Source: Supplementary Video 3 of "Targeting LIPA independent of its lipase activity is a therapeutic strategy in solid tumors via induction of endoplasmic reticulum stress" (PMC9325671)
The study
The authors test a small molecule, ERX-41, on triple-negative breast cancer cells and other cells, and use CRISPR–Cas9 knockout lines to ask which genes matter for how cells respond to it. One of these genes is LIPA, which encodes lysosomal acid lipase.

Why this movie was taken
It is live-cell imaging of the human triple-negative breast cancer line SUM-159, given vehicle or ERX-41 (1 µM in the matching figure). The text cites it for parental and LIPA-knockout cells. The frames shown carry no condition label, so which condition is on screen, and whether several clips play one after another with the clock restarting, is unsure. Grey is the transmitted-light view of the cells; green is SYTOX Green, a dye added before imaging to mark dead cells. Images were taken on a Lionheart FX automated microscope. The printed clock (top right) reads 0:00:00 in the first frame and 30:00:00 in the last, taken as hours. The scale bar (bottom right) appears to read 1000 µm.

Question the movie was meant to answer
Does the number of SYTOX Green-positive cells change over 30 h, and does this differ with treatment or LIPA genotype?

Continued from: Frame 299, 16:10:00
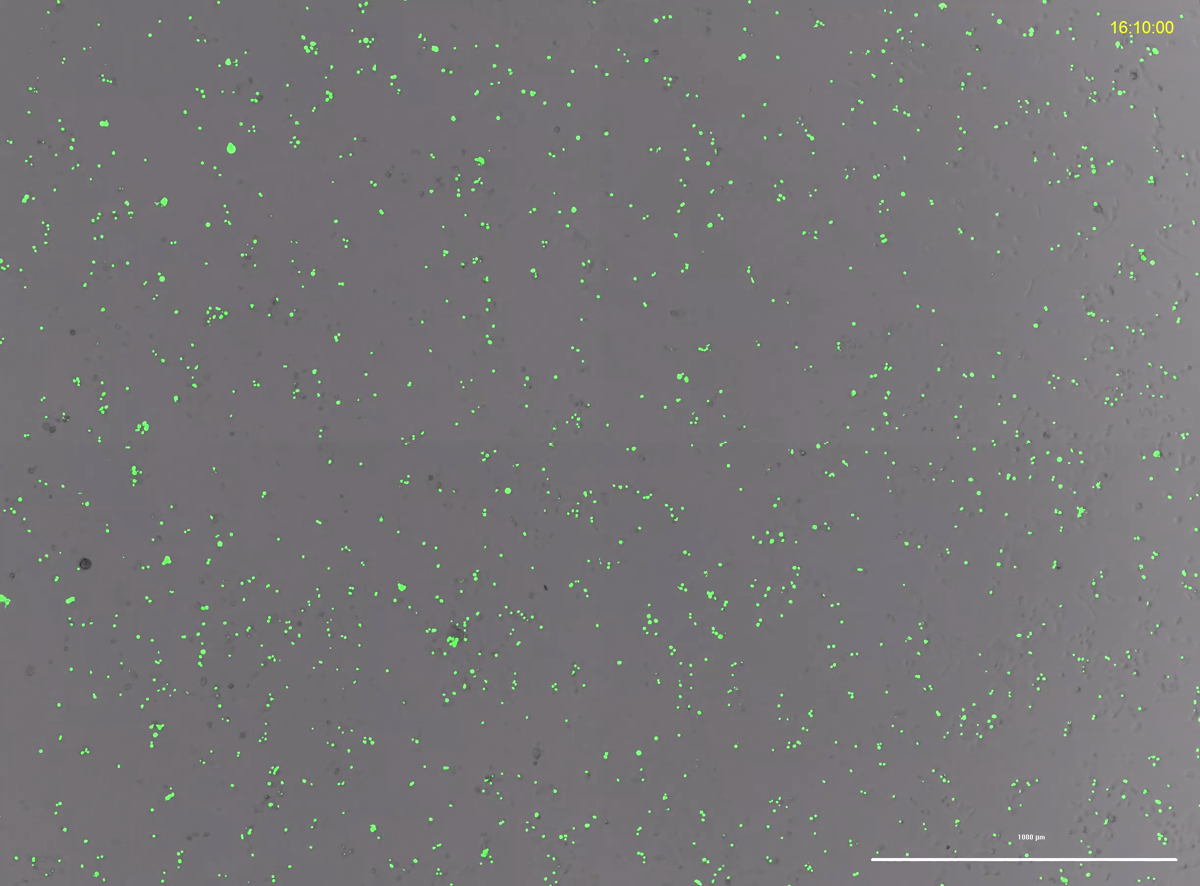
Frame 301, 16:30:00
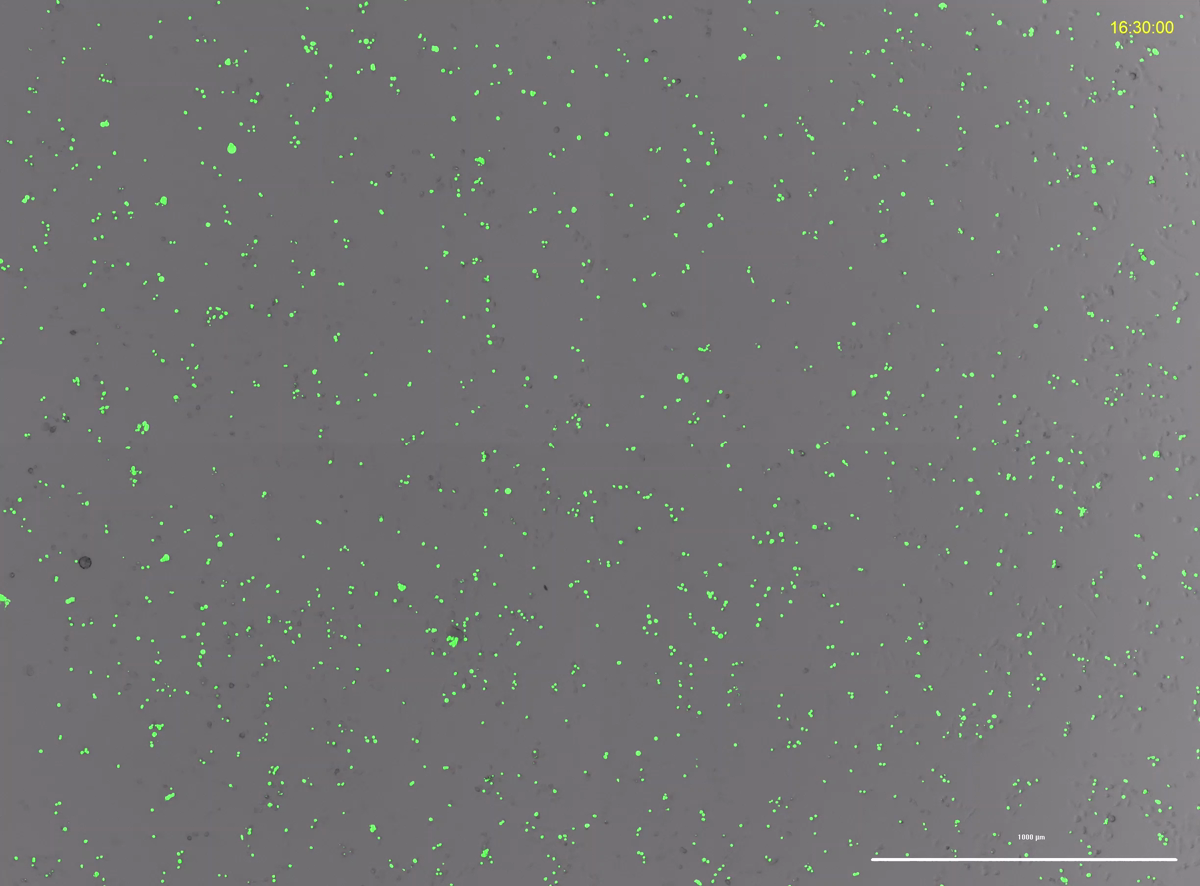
Wild-type SUM-159 cells under ERX-41 simply continue their steady membrane rupture over these 20 minutes, with no second wave. Nearly all SYTOX-positive nuclei hold their places and brightness, so dead cells are staying on the dish and their DNA still binds dye.

Some cells are probably newly permeable. A dark clump in the upper left that excluded dye at 16:10 now holds a small spot, and small specks appear elsewhere, taking the total from about 1,200 to about 1,260. At the average pace since 6:10, 70–85 per hour, some 25 new positives would be expected; the excess is small and may partly be image compression. Small new specks could be early dye entry or fragments, and need to persist to count as deaths.

The dark round body at the far left still excludes dye, as do flat cells toward the right edge. These may be coping better with the drug or simply failing later.

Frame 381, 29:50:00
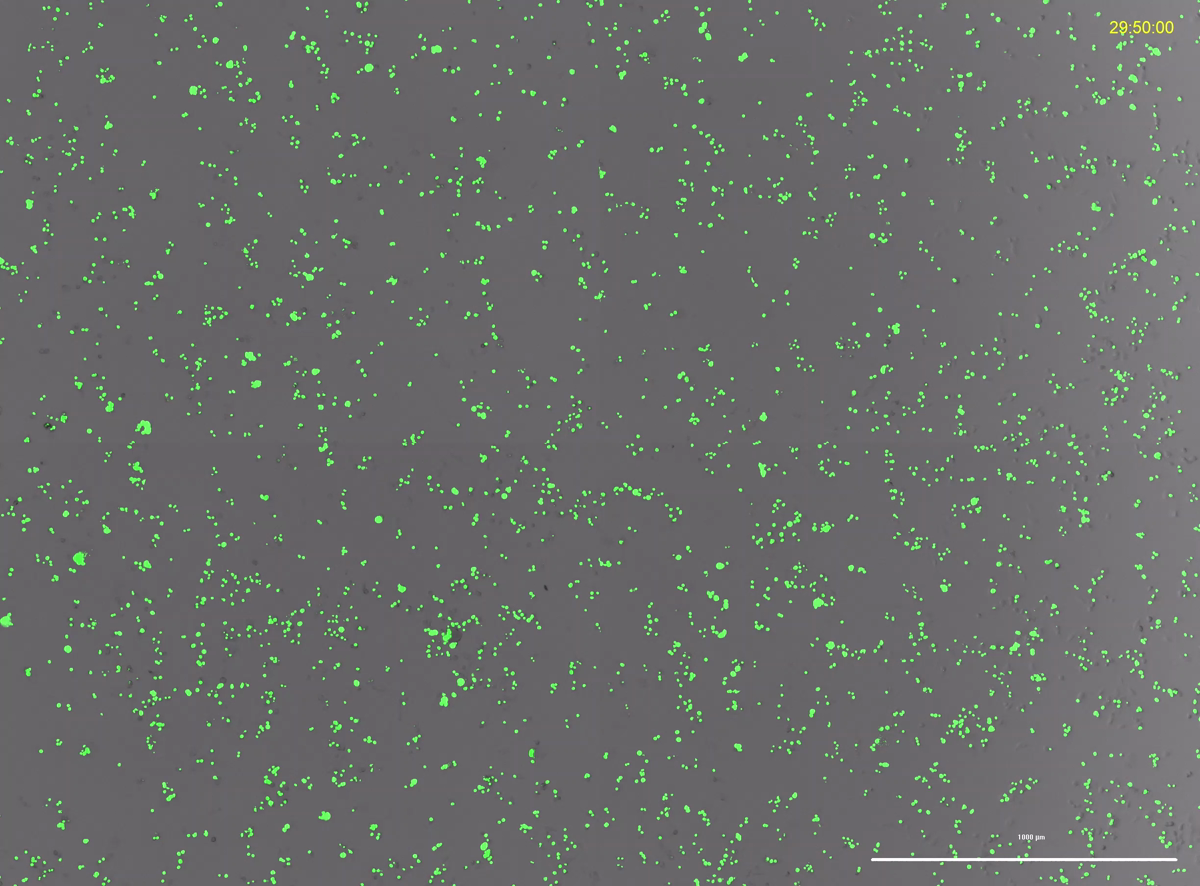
Wild-type SUM-159 cells under ERX-41 keep losing membrane integrity for another 13 hours, taking the SYTOX-positive count to at least 2,000, and perhaps 2,500 if touching nuclei are separated. The spots build up steadily with no sudden wave, and most older ones stay lit, so this is mainly accumulated death. The average pace, roughly 65–85 per hour, is about the same as between 6 and 16 h, so killing settles into a sustained rate rather than petering out as only tougher cells remain.

The dark round body at the far left excludes dye through 25:10, is brightly positive by 26:30 and remains so: it was failing later, not escaping. It is about 40 µm wide, so it may be a clump. Staggered rupture probably reflects cells differing in how long they buffer the stress, though some may have divided first.

Some flat cells near the right edge still appear dye-negative. The count is nine- to tenfold above the roughly 235 in vehicle-treated wild-type cells at 30 h, a difference too large for small density differences to explain. It also means this culture held at least 2,000 cells, far more than the faint transmitted-light view showed. LIPA dependence is still untested.

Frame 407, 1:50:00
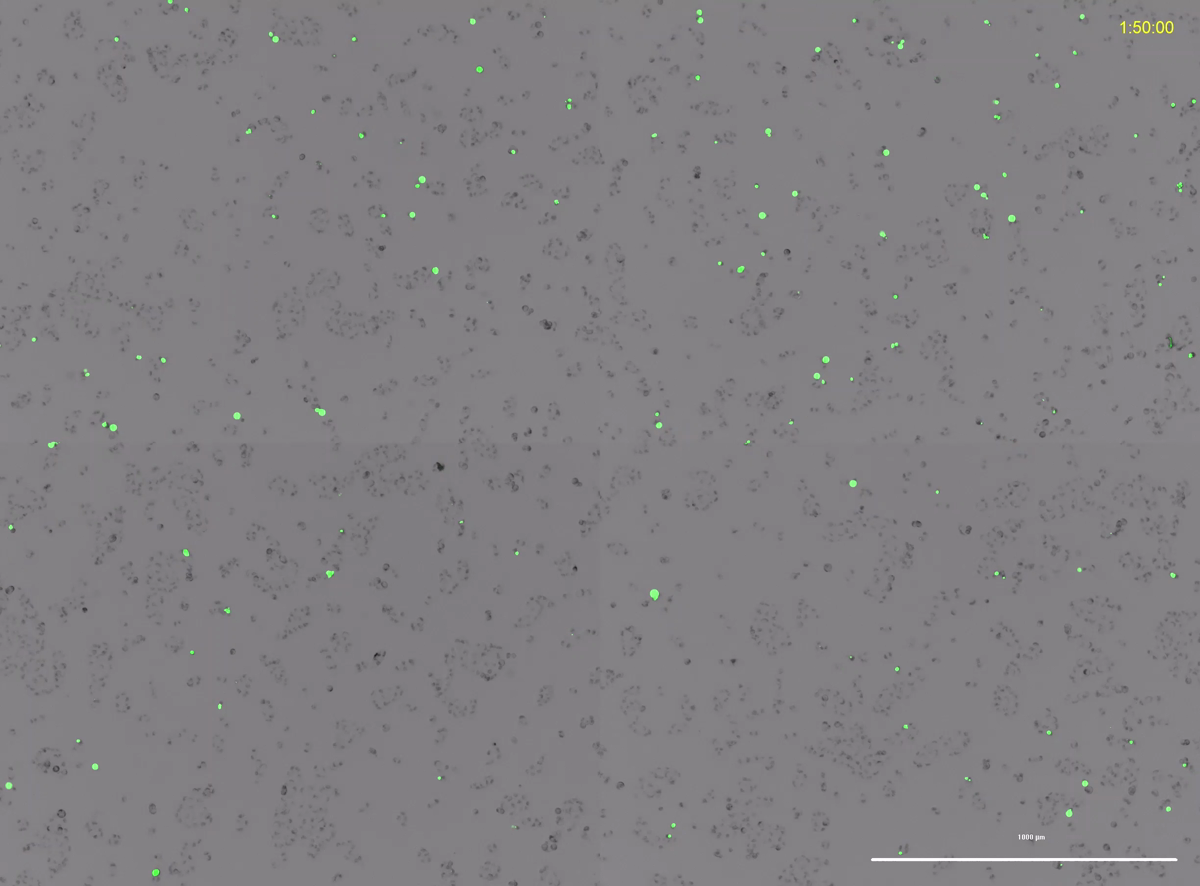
The movie now names a third culture, SUM-159 knockout cells given vehicle, and its clock has restarted, so the drop from more than 2,000 dead nuclei is a new baseline. The knockout is presumably of LIPA, going by the study.

Most of these cells are intact at 1:50. They form many loose patches that exclude SYTOX, so cells lacking LIPA can evidently attach and keep sealed membranes. SYTOX-positive spots rise from about 85 at 10 minutes to about 120. A bright one below the centre persists, while others shift or appear where no clear precursor stood, so settling corpses probably contribute alongside some deaths. A near-black, irregular clump left of the centre never lights, but it looks more like debris than a cell.

This baseline is higher than in either wild-type culture, but contrast and probably density differ, so raw counts would mislead. Neither patchiness nor early death can be pinned on LIPA loss. Without drug, this clip measures background death for the knockout line, to set beside roughly 235 positives at 30 h for wild-type cells with vehicle.

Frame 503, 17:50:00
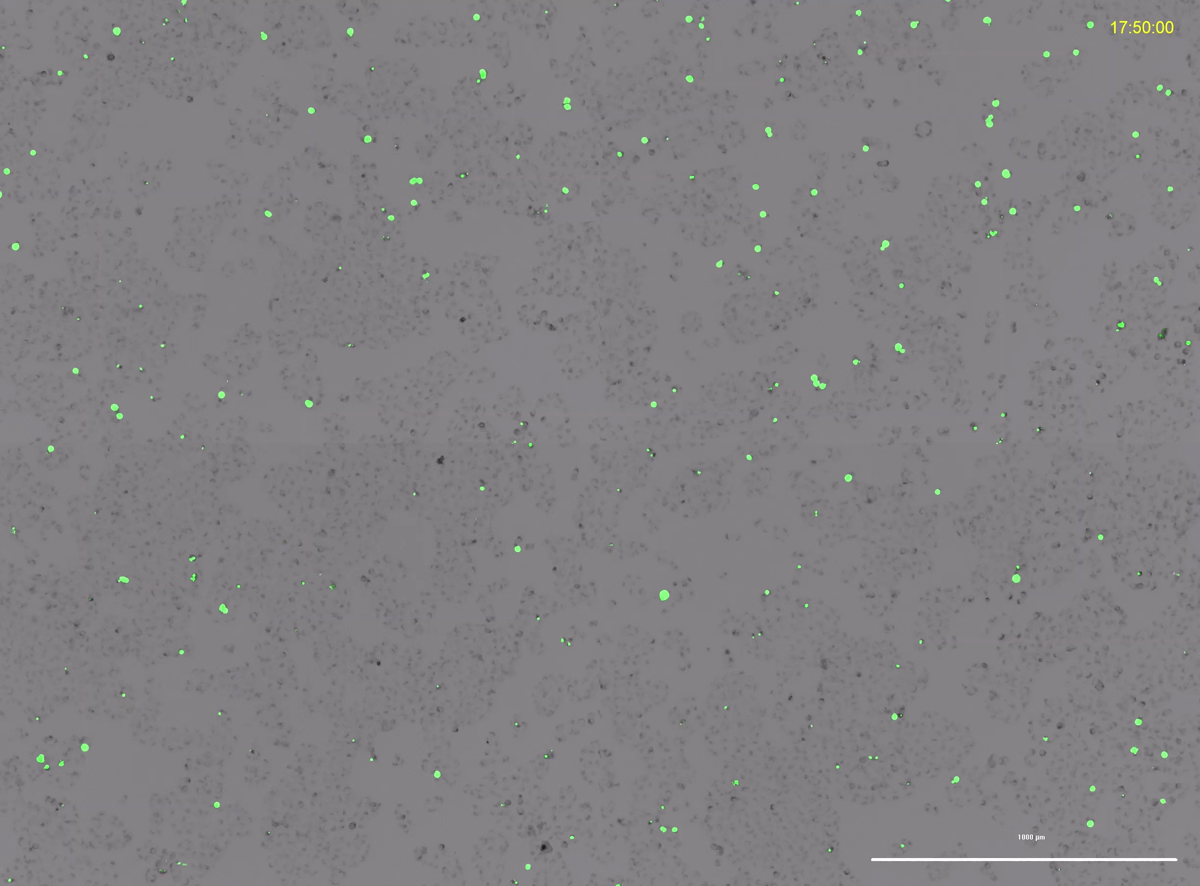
The knockout cells, without drug, are filling the dish while losing only scattered members. Loose patches separate at 1:50 enlarge and partly merge by about 10 h, and dye-excluding cells occupy more of the gaps by 17:50, with cell-sized bodies up by roughly half. Growing patches that keep their packing suggest proliferation as well as migration, though individual divisions are not resolved; either way, these cells can expand without the targeted protein, presumably LIPA.

SYTOX-positive spots rise gradually from about 120 to roughly 215, some 6 per hour, with no surge. Some dark rounded cells in a lower-left patch take up dye between about 7 and 12:30 and stay lit, so these look like deaths in place. One older corpse left of the centre is drawn out into tendrils by about 10 h and reduced to specks by 15–18 h, and corpses near the lower edge spread and break up over the same hours, probably torn apart by crawling neighbours.

Wild-type cells under ERX-41 had about 1,200 positives by 16:10, so neither handling nor knockout alone causes comparable killing. Only drug-treated knockout cells can test protection.

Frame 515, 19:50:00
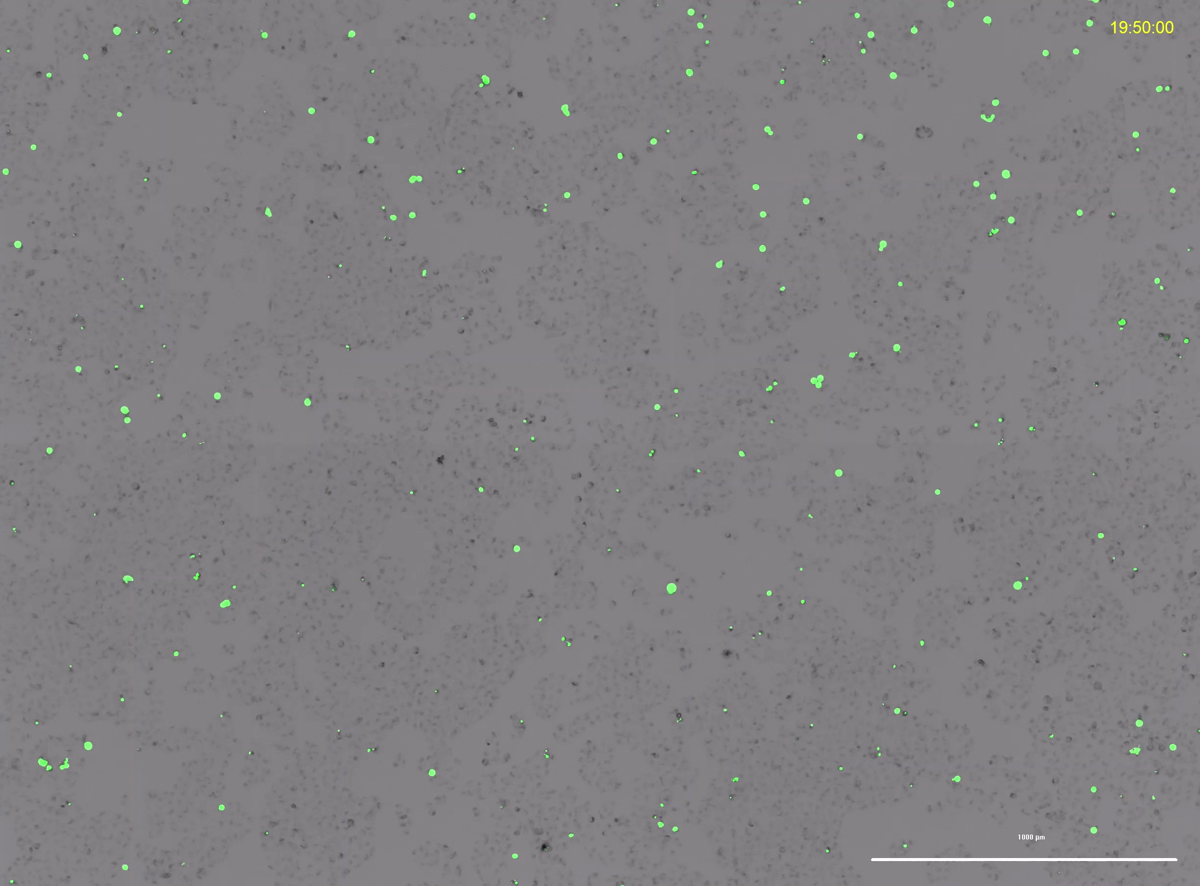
The knockout cells without drug remain mostly intact, and their death signal hardly changes over these two hours. SYTOX-positive spots stay near 220, with no surge. A bright spot or two appears near the upper edge without an obvious rounded precursor, so these may be displaced corpses rather than fresh deaths.

The existing corpses are not quite still. Several bright nuclei shift by roughly 20–40 µm in different directions, and the group right of centre rearranges into a compact trio. Living cells crawling beneath or beside them probably nudge them, although medium movement could contribute.

Open gaps between the enlarged patches remain plain, so the dish is not yet full. Over so short a time no further expansion can be seen. The continuing low turnover still fits a knockout that is tolerated at baseline, and says nothing yet about protection from ERX-41.

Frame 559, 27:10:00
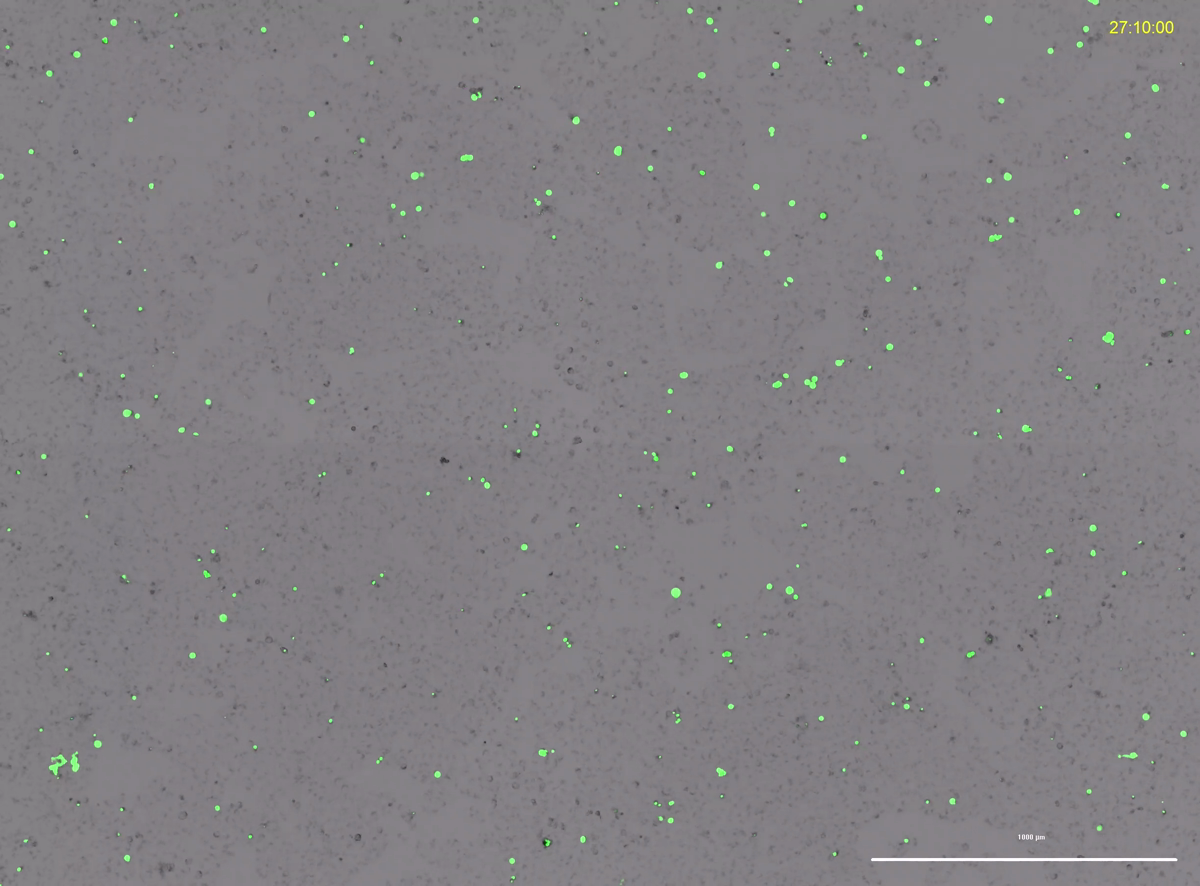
The knockout cells, without drug, keep turning over slowly and show no collapse: SYTOX-positive spots rise from about 220 to roughly 270 over these seven hours, about 7 per hour, while most cells still exclude dye and the gaps between patches keep narrowing. The dark body near the lower edge, dye-negative at 19:50, now carries a signal in place, so it probably contains a cell that has lost membrane integrity.

Dead material is also being remodelled. The lower-left corpse group grows steadily into a ragged cluster, which could reflect fresh deaths, gathered corpses or spreading DNA. Meanwhile, a bright corpse above it is drawn out by 24:50, thin by 26:10 and reduced to specks by 27:10, probably dispersed by moving neighbours. Such losses mean spot counts understate cumulative death.

New dark, dye-negative clumps appear from about 23:30; they may be rounding, stressed or drifting cells. Wild-type cells under ERX-41 had more than 2,000 positives near 30 h, so this still looks like background death, and protection remains untested.

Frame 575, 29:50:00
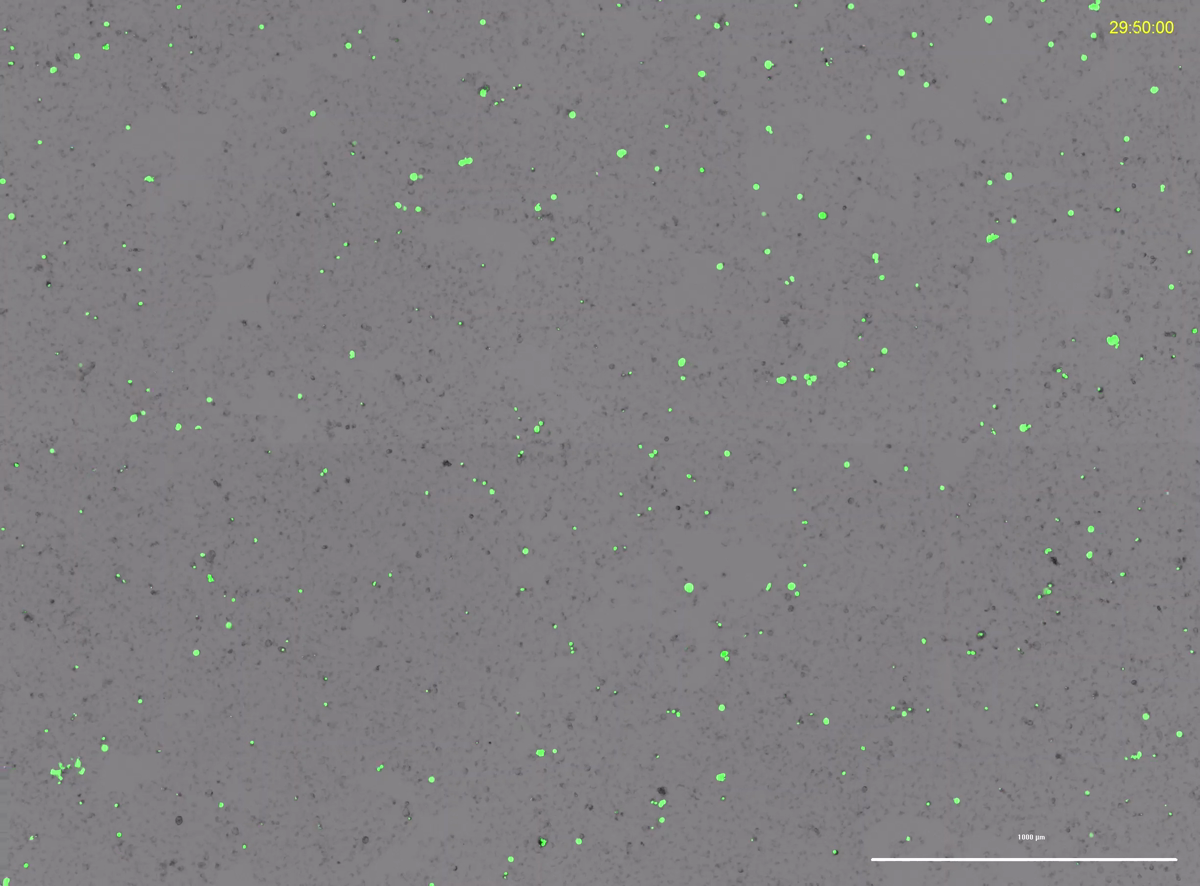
The knockout cells reach nearly 30 h without drug still in slow turnover: SYTOX-positive spots rise from about 270 to roughly 300–315, some 10 per hour, many of the newcomers small enough to be fragments. Most cells still exclude dye and now form an almost continuous population, with cell-sized bodies about double those at 1:50, so these cells have probably proliferated. The dark body near the lower edge stays positive, strengthening the case that it holds a dead cell.

The ragged lower-left corpse group, which had been growing, now draws together and loses fragments, so its earlier spread probably owed more to gathered or stretched debris than to fresh deaths alone. A large corpse right of the open gap below centre moves about 45 µm, probably pushed by crawling cells.

New dark, dye-negative bodies appear beside dead nuclei, one near the lower edge by about 28:00 and one toward the right by 29:30. They may be drifting clumps or cells failing early.

This clip sets the knockout's background: somewhat above wild-type cells with vehicle (about 235) in raw count, in a culture that may be denser, and far below drug-treated wild-type cells. Whether the knockout protects needs the same line with ERX-41.

